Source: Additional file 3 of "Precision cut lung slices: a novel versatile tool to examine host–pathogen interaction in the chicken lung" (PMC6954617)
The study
The authors cut thin living slices from the lungs of immunologically mature chickens, keep them in culture, and test culture conditions, cell survival, tissue structure, and responses to stimuli and microbes.

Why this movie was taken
It is part of the assessment of slices kept in long-term culture. The 500 µm slice comes from a CSF1R-eGFP transgenic chicken and was filmed 21 days after slicing; the caption mentions no added stimulus or microbe. Green is eGFP driven by the CSF1R promoter and enhancer, which marks mononuclear phagocytes (high in the macrophage lineage, low in granulocytes). Other lung cells are not labelled. Single panel, widefield live imaging with a 20× objective, cropped to a region of interest. One image every 30 s for about 1 h (116 frames in the file). No clock or scale bar is visible in the first and last frames. Red dashed boxes are drawn at fixed image positions; the caption does not explain them. Live slices were imaged floating in medium under a coverslip.

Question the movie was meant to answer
What do the eGFP-positive cells in the slice do over the hour, after three weeks in culture?

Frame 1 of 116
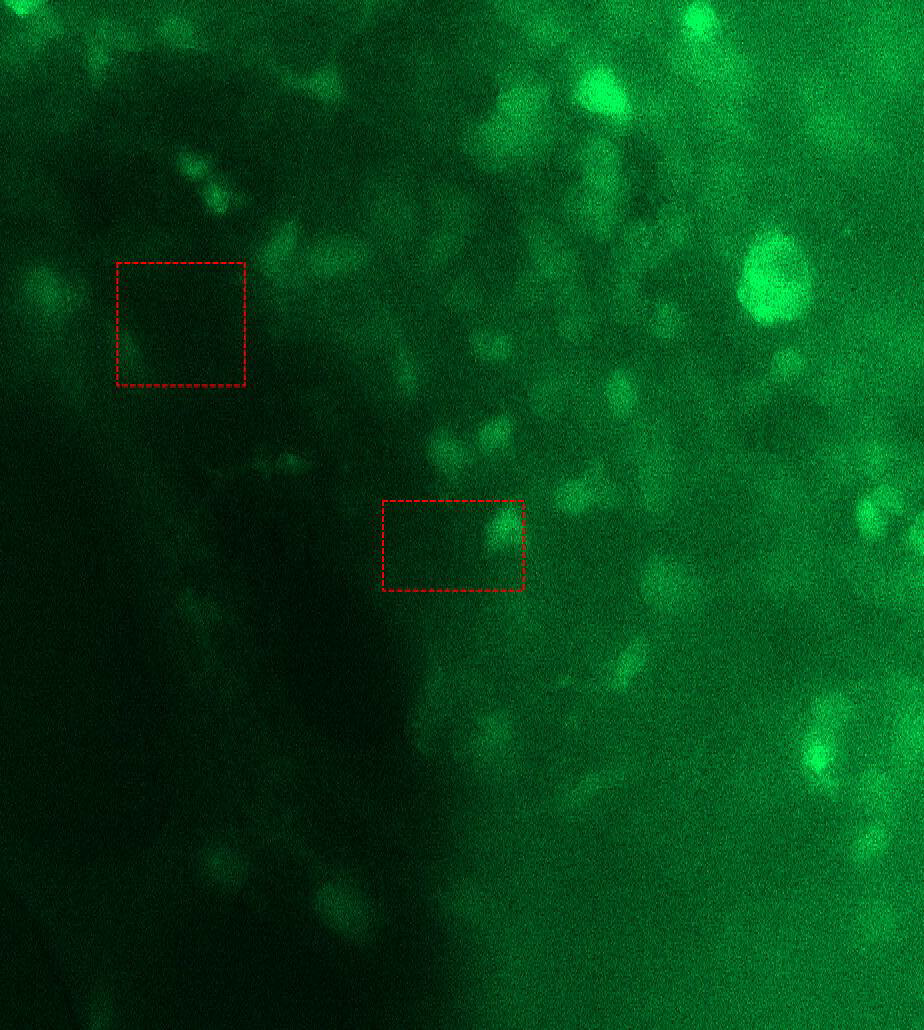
The chicken lung exchanges gas in rigid parabronchi, whose walls open into atria and then into a fine mesh of air and blood capillaries. Mononuclear phagocytes police this tissue, taking up particles, microbes and dead cells. CSF1R, the receptor for CSF1 and IL-34, supports their survival and differentiation, so eGFP from its promoter reports macrophage-lineage identity rather than activation. After 21 days without circulation, the slice can no longer recruit monocytes from blood, so these cells must have persisted or arisen locally. The hour of filming asks whether they still move and probe.

At the start, the slice still holds many eGFP-positive cells, crowded in the tissue and sparse in a dark zone that is probably an airway or other open space. Most look rounded or oval, with a few elongated, though out-of-focus light from the thick slice would hide fine processes. Reporter level and size vary: one very large, bright cell has a mottled interior, perhaps a macrophage loaded with vacuoles, a multinucleated giant cell, or a tight cluster. One boxed area is almost free of labelled cells, and the other has a compact cell at its tissue-side edge. Retained eGFP suggests viability, but only movement will show active behaviour.

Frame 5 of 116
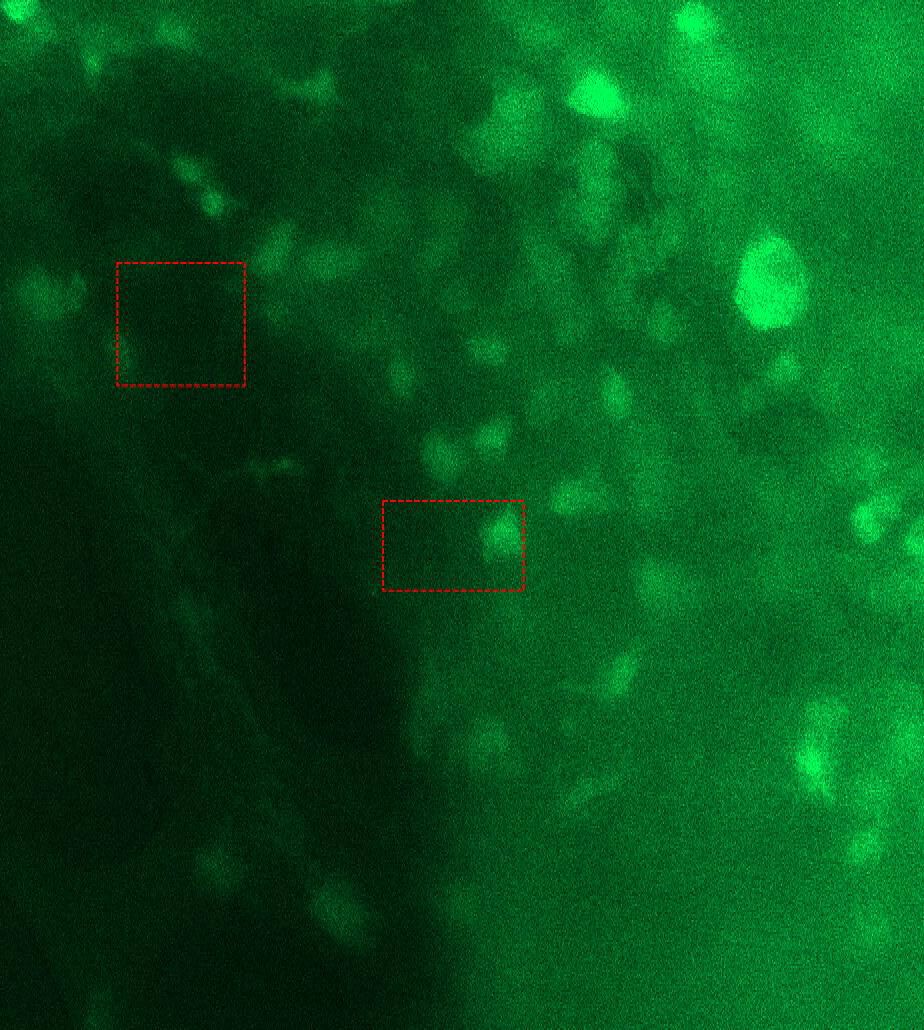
Over these first two minutes, most macrophage-lineage cells hold their places relative to their neighbours. Nearly all of them move together by the same small amount, as expected if the floating slice is drifting, so this is not migration. Two minutes is enough for a macrophage to extend or withdraw a process, but usually too short for it to crawl a full body length.

The clearest local change is at a cell just outside the nearly empty boxed area. It gains a lobe on the side facing the box, visible by frame 3 and still there now. This could be a broad, actin-driven pseudopod, or a second cell coming into focus beside it. A faint strand across the dark zone also becomes clearer, so the focal plane probably shifted slightly, which keeps both readings open. The giant bright cell keeps its outline while its mottling softens, so I would not infer vacuole turnover from that.

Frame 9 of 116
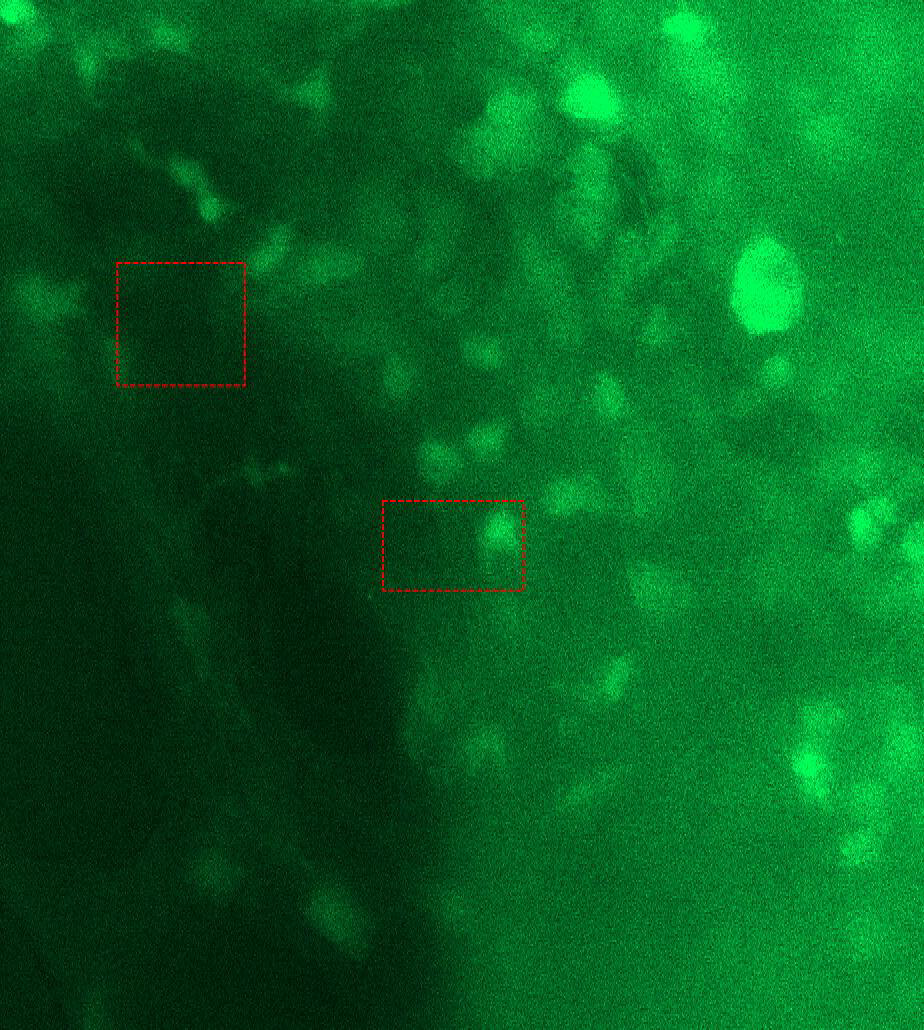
The macrophage-lineage cells are still mostly anchored in the tissue, but a few now seem to be changing shape in place. The best candidate is the paired, bead-like structure above the nearly empty boxed area. Its two bodies become joined, and a thin process leading away from them strengthens over successive frames, with a small swelling at its far end. That would fit one elongated phagocyte, or two touching cells, pushing cytoplasm into an actin-supported protrusion to sample the surroundings. A faint strand was already there, however, so some of the gain could be refocusing.

The cell beside that box keeps its box-facing lobe, now more continuous with its body, which modestly favours a pseudopod over a second cell. The compact cell in the other box shifts its brightest part slightly but does not travel.

The giant cell brightens along with the background, so this is probably not a rise in CSF1R-promoter activity.

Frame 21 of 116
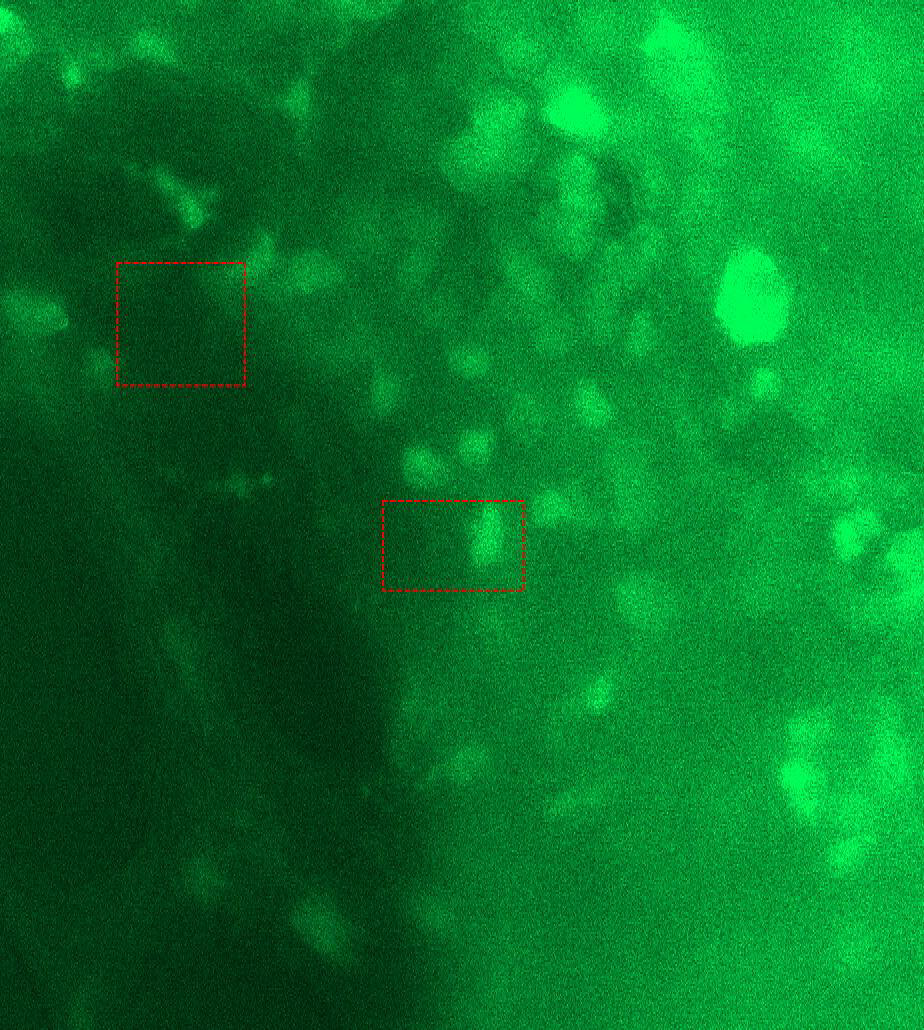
Several macrophage-lineage cells are now remodelling their shape over about six minutes while their bodies stay anchored. The compact cell in the tissue-side box lengthens steadily from rounded to column-like, yet its centre moves little beyond the slice's shared drift. That fits cortical actin and myosin reshaping a phagocyte, either to probe its surroundings or to polarise before crawling.

The bead-like pair above the nearly empty box draws into a thicker body with a short side branch, as the long process noted earlier fades and appears to shorten. Farther into the tissue, another cell's tail dims while its body becomes compact. Extension in one place and withdrawal in another would be expected of local surveillance, although loss of focus could hide a thin process; the sharper outline of a cell near the dark zone's edge suggests the focal plane has shifted again.

The giant cell keeps its outline and place among its neighbours, so it shows no motility so far.

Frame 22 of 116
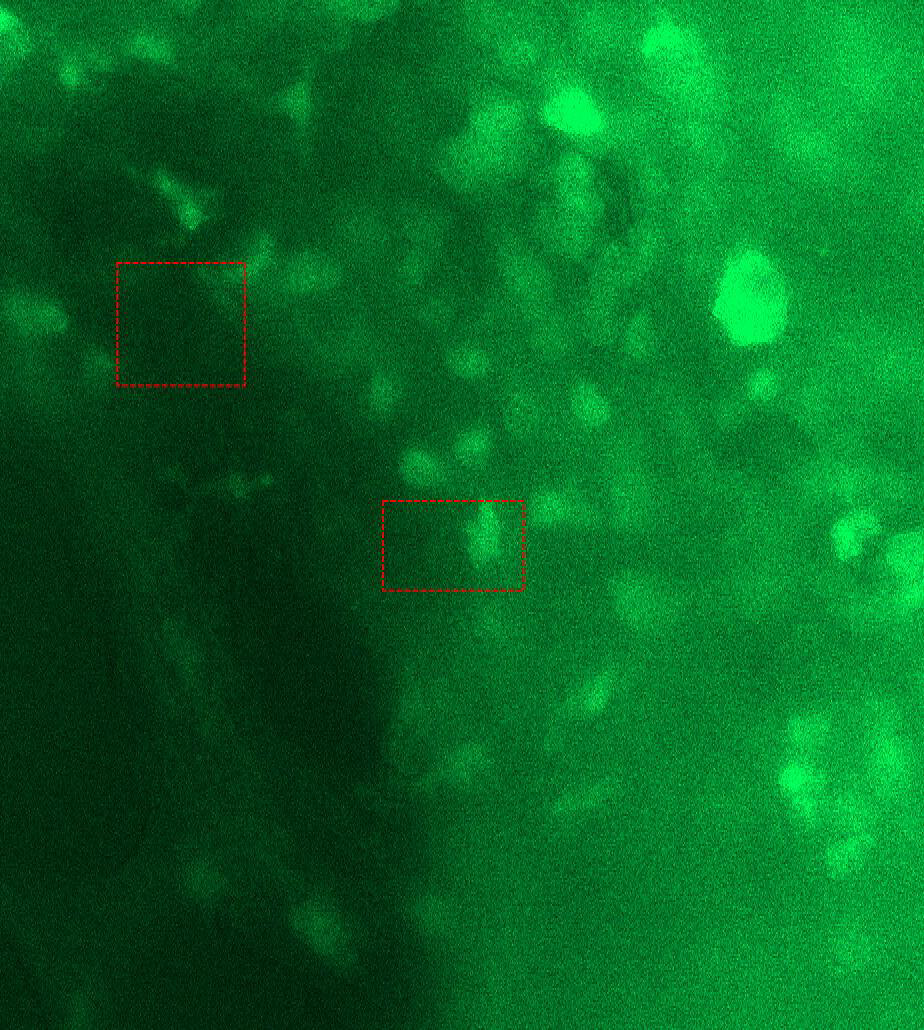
The macrophage-lineage cells make no clear move in these 30 seconds. Labelled cells across the tissue shift together by a similar small amount, and many change sharpness at once, so the slice has drifted slightly sideways and in depth rather than the cells crawling.

The giant cell keeps its outline, and a dimmer patch shows again in its upper part as overall brightness falls. Much of this cell was bright enough to saturate the image just before, which hides internal contrast, so the patch is a standing feature coming back into view rather than a newly formed vacuole. An unevenly filled interior, from vacuoles or several closely packed cells, would look like this.

The column-like cell in the tissue-side box stays elongated and now tapers at one end, consistent with a polarised phagocyte, although refocusing could produce the taper. Below it, a cell that looked compact shows a slanting, tail-like outline again. That sudden return weakens my earlier reading of tail withdrawal as active remodelling; the tail may simply have left focus.

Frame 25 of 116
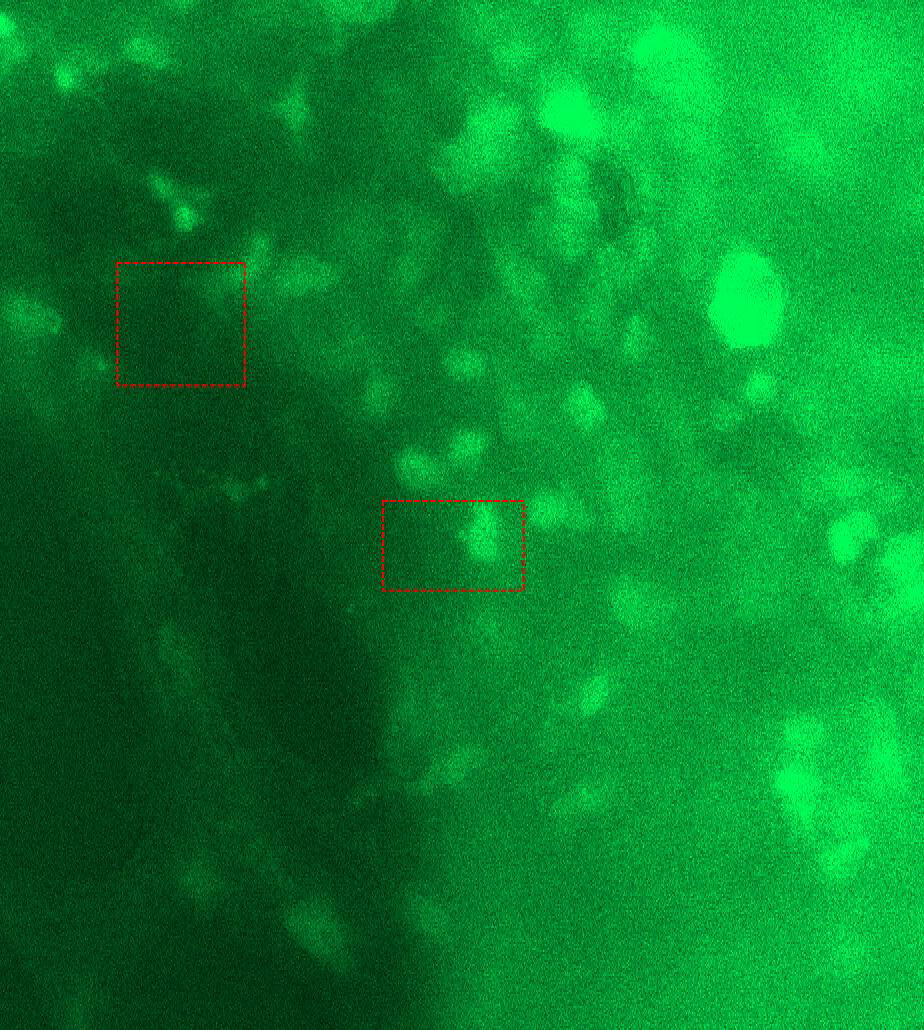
The macrophage-lineage cells remain anchored over these 90 seconds, with any activity confined to their edges. In the tissue-side box, the column-like phagocyte becomes slightly shorter and broader, its taper blunts, and a small bump appears on the flank facing the dark zone. That could be a new actin-driven protrusion as the cell changes where it probes; it has not turned its elongation into crawling.

Above the nearly empty box, the forked cell keeps its side branch while its lower end rounds into a distinct bead, perhaps as cytoplasm redistributes within it. The cell below the tissue-side box looks compact again as its slanting tail fades, so that tail's reappearance was brief and still cannot be separated from focus change.

Labelled cells and background brighten together in the last 30 seconds, far too abruptly and uniformly for new eGFP synthesis. The giant cell's dim patch persists until that brightening masks it, which supports a standing internal feature rather than one that has just filled in.

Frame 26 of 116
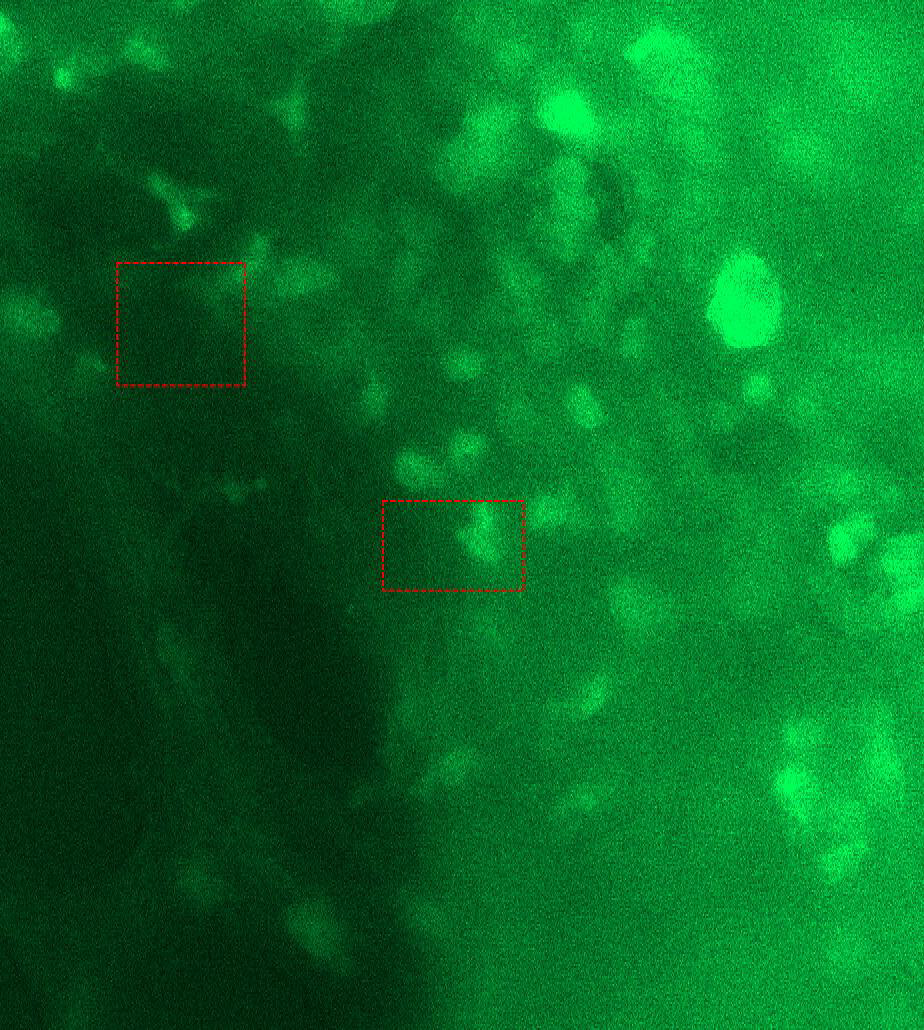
The column-like phagocyte in the tissue-side box is probably extending the flank bump seen 30 seconds ago. It now stands out as a blunt lobe facing the dark zone, while the part of the cell above it looks narrower. The body stays in place apart from the slight drift it shares with its neighbours. Local actin assembly could push out a pseudopod this quickly, with cytoplasm flowing into it. However, the forked cell's arms and a fine strand in the dark zone also sharpen in this frame, so a small focus shift may exaggerate the lobe. It needs to persist or grow to count as real probing.

Labelled cells and background dim together, reversing the last brightening. eGFP is too stable to be lost in 30 seconds, so this is a change in illumination or detection, not in reporter level. The giant cell's dim patch reappears in its upper part as expected, confirming that the brightening had only masked it.

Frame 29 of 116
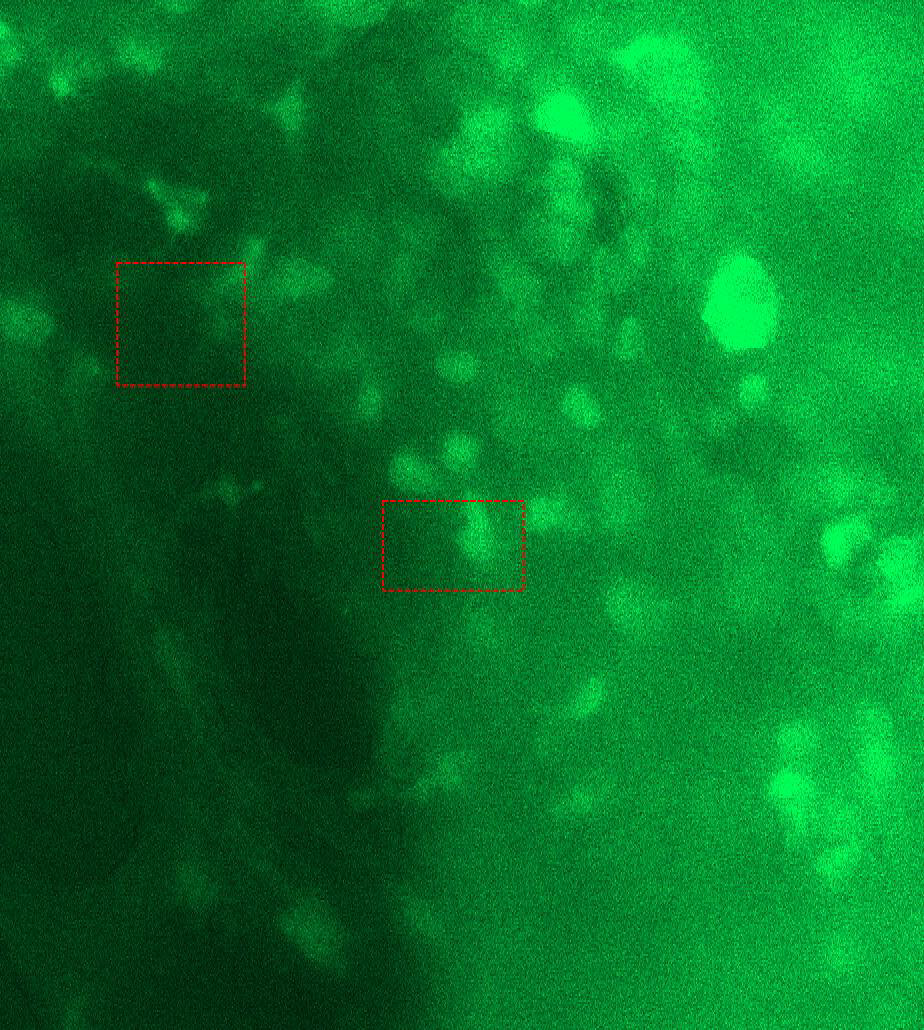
The column-like phagocyte in the tissue-side box does not keep its pseudopod, but it starts to extend another way. Over these 90 seconds the lobe facing the dark zone merges back into a smoother, upright body. Macrophages often make ruffles or blunt protrusions that collapse within a minute or two if they fail to anchor, so this could be a brief probe, although the lobe fails the persistence test I set and a focus effect is just as likely. Meanwhile the cell's upper end stretches toward the pair of rounded cells, against the direction of the slice's drift, which sideways drift cannot produce. It may be polarising toward them.

The forked cell above the nearly empty box also remodels: its side branch becomes shorter and thicker, and the gap between its arms partly fills, giving a more triangular body. Cytoplasm may be flowing back from the branch into a broader, sheet-like edge. The faint process leading away from it is also clearer again, so its earlier fading was probably at least partly loss of focus rather than true shortening.

The giant cell shows no independent movement.

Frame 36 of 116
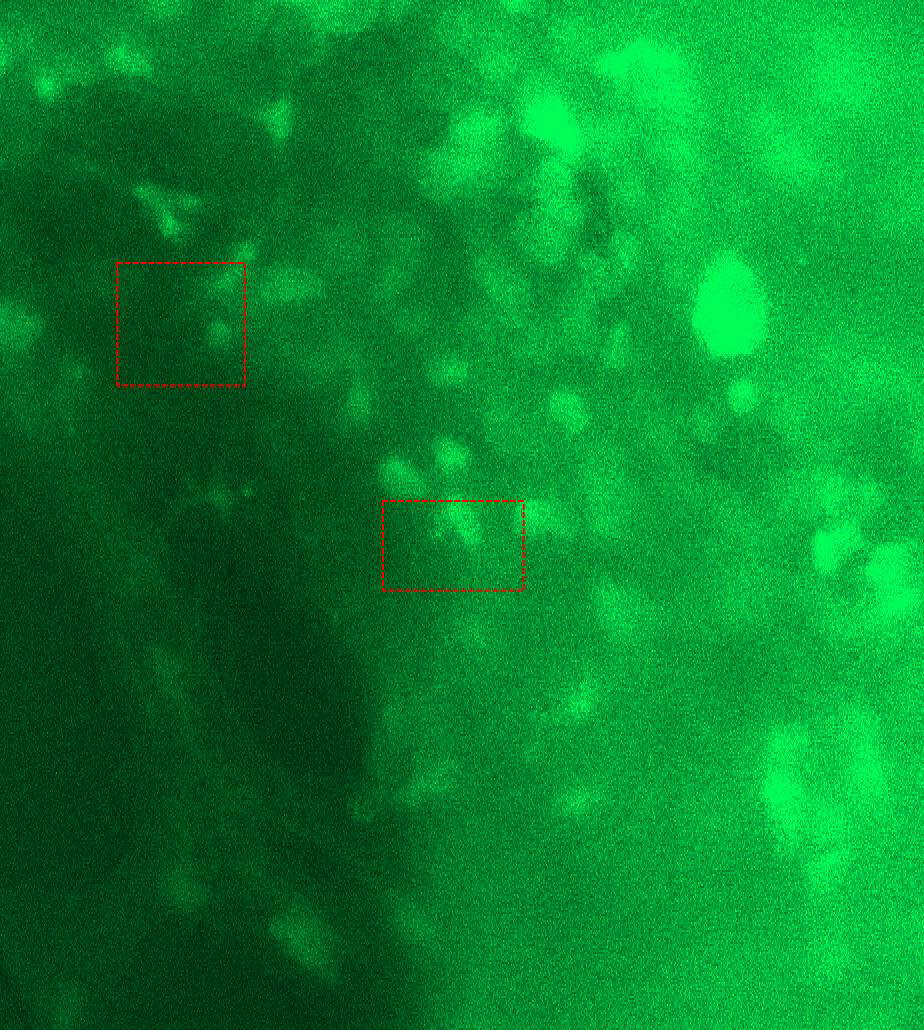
The column-like phagocyte in the tissue-side box is now reorganising and advancing a short way. Over three and a half minutes its far end draws up toward the two rounded cells above, its body tilts, and by the last minute a short prong splays toward the dark zone. Its centre shifts by nearly half a cell diameter toward those cells, while they and its other close neighbour share only the slice's drift, so drift does not explain it and focus alone explains it less well. Actomyosin contraction could be retracting the trailing end while adhesions hold the front, with actin assembly pushing out the flank. The same flank made the brief lobe earlier, so I now lean toward that lobe having been a genuine probe.

The forked cell above the other box narrows again and its two arms reappear, so the sheet-like edge I suggested did not last. Inside that box, a small compact body grows distinct near the tissue side. It was faintly present before, so it may have rounded up or come into focus; its entry mostly follows drift.

The giant cell remains anchored.

